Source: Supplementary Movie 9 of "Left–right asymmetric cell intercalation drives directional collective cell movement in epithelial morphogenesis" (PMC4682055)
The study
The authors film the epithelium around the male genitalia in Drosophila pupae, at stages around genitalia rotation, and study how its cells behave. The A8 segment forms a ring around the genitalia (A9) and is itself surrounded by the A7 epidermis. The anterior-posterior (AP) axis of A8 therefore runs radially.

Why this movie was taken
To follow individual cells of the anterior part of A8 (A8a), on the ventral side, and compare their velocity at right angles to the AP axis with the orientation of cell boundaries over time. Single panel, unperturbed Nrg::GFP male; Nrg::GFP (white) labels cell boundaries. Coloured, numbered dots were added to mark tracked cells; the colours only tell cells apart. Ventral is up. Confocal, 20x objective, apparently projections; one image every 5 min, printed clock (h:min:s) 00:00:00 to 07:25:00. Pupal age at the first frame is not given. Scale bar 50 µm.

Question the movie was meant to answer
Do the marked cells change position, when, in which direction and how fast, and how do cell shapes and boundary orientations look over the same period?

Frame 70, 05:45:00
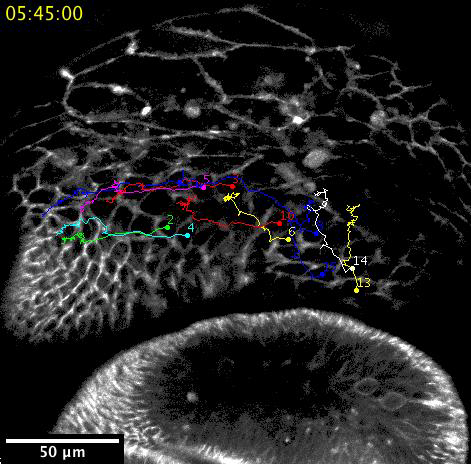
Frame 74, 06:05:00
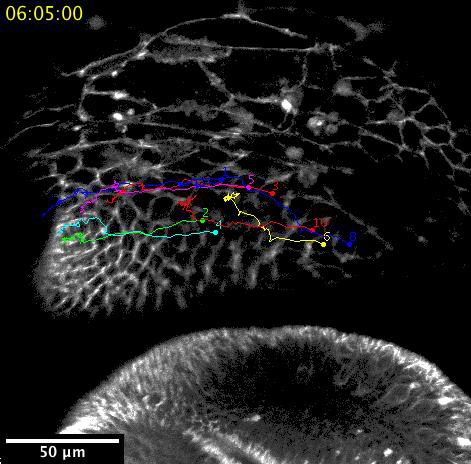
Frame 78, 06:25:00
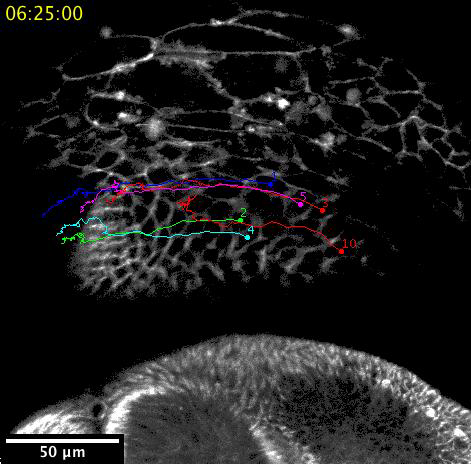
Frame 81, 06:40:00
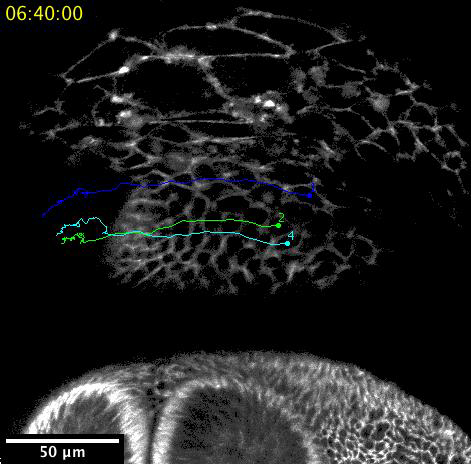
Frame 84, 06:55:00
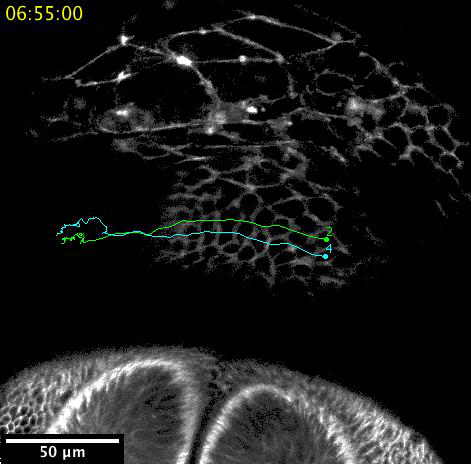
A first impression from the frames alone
The trailing limit of the visible A8 patch travels with the cells, so it may be a material step or fold rather than the edge of the imaged depth. From about 05:45 the visible A8 patch has a fairly sharp trailing limit made of small, bright, crowded outlines. It moves clockwise at nearly the same pace as cells 2 and 4: its distance behind cell 4 stays roughly 70-75 µm from 05:45 to 06:55 while both advance about 60 µm (rough readings from the contact sheets). My notes explained the shrinking patch as a sheet curving out of depth. A smooth, axisymmetric ring rotating through a fixed depth window should leave a limit that stays put while cells stream across it. A limit that moves with the cells suggests relief carried by the tissue, such as a groove, fold or non-uniform height of A8, or a whole-animal tilt that happens to keep pace. It also matters for the slant reading, because small cells with long parallel boundaries at that limit are what an inclined sheet looks like in projection.

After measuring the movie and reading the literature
Rear edge of visible ring moves with cells
In one fly pupa, the rear edge of the visible part of the rotating tissue ring around the genitalia travels along with the cells for about 50 minutes before slowly overtaking some of them, which suggests the ring is not the same all the way round, although its height was never measured.

What cannot be settled comes first. There are no z-stacks, so the height of A8 was not measured, and this is one limit in one fly. No other movie shows the same depth limit cleanly.

The motion itself is real. As A8 rotates, the rear edge of its visible patch stays 162-176 px (about 74 µm) behind cell 4 in 8 of 8 measured frames, while both travel about 60 µm. Following the outlines themselves, 35 of 40 patches just ahead of the edge could be traced from frame 71 to 80. Of these 33 kept their distance within 15 px and none was overtaken, while the edge moved about 80 px. So for about 45-50 minutes the same tissue stays at the edge. The leading edge behaves differently: over frames 75-85 it shows no net movement while outlines stream through it, although earlier it retreats upstream. The A7 epidermis keeps its limits and brightness, which argues against tilt, drift and bleaching. A9 moves twice as fast as the edge.

The edge is not purely material. By frame 84 only 18 of 32 patches kept their distance and 3 were overtaken. The posterior band is outrun from the start, and A8 near the limit dims more than fourfold while A7 does not. A8 is therefore also sinking or being shaded.

What is the edge? In Movie 1 a dense flank patch of marked A8a nuclei rotates over the ventral side with a rear limit near nuclear speed, but that limit could be an expression border. In Movie 3 small, well focused cells arrive behind larger ones, so small outlines are not just slant. The source's supplement shows, without discussing relief, a dense A8 flank patch that is domed in section and a ring of unequal length and slope, and draws the dorsal domain following the ventral one round. I infer that the limit is the rear rim of this crowded, domed sector, with lower or hidden tissue behind. A narrow fold is less likely because nothing reappears behind it.

The paper's printed panels of this movie stop at 05:00, before the limit enters, so its stills are unaffected. What is left as new is small: a carried visibility limit in one movie, and a caution about boundary angles read from projections near that rim.

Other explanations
A) Narrow fold or groove carried by A8, about 0.12. For: limit carried; lines near it turn toward the direction of motion (about 10-35 deg, against 55-75 deg further ahead). Against: no tissue reappears behind it by 07:25.
B) A8 sinking or A9 shading that happens to keep pace, about 0.22. For: A8-only dimming, erosion in frames 80-85, posterior band outrun, the dense patch in Movie 1 dims at the ventral side. Against: 0 of 35 patches overtaken in frames 71-80; shading tied to A9 should move near 20 px/frame, not 8.
C) Tilt or drift of the whole animal, about 0.03. Against: A7 limits still; 0 of 6 A7 patches follow.
D) Fixed optical limit of a smooth axisymmetric ring, about 0.03. Against: trailing limit moves.
E) Clipping or threshold: four thresholds agree in the middle bands; clipping only sharpens the edge.

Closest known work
PMC4682055 (source, opened) is the nearest: same tissue, rotating dense A8a domains, sections with a domed patch and uneven ring. New here: only that a visibility limit is carried with the cells in Movie 9. PMC5516087 (opened, passages): vertex model of the A8 ring predicting non-uniform cell motion and junction waves, not relief. PMC10937369 (opened, passages): terminalia atlas, folds on claspers, not A8a. PMC10504328 (opened, passages): A8 Engrailed and spiracle network, not relevant. PMC6338758: search result only. Only openly licensed papers were searchable.

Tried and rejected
Tilt or drift; bleaching or global focus loss (A7 flat); limit tied to A9 in frames 70-80; threshold artefact. Earlier Movie 1 limits at thresholds 12 and 18, and the first nuclear flow, were unreliable. Movie 1 all-nuclei channel: too contaminated by A9. Movie 2: no stable comparison. Cumulative A7 patch tracking: too noisy for a drift value. Slant as the only cause of small outlines: weakened by a check.

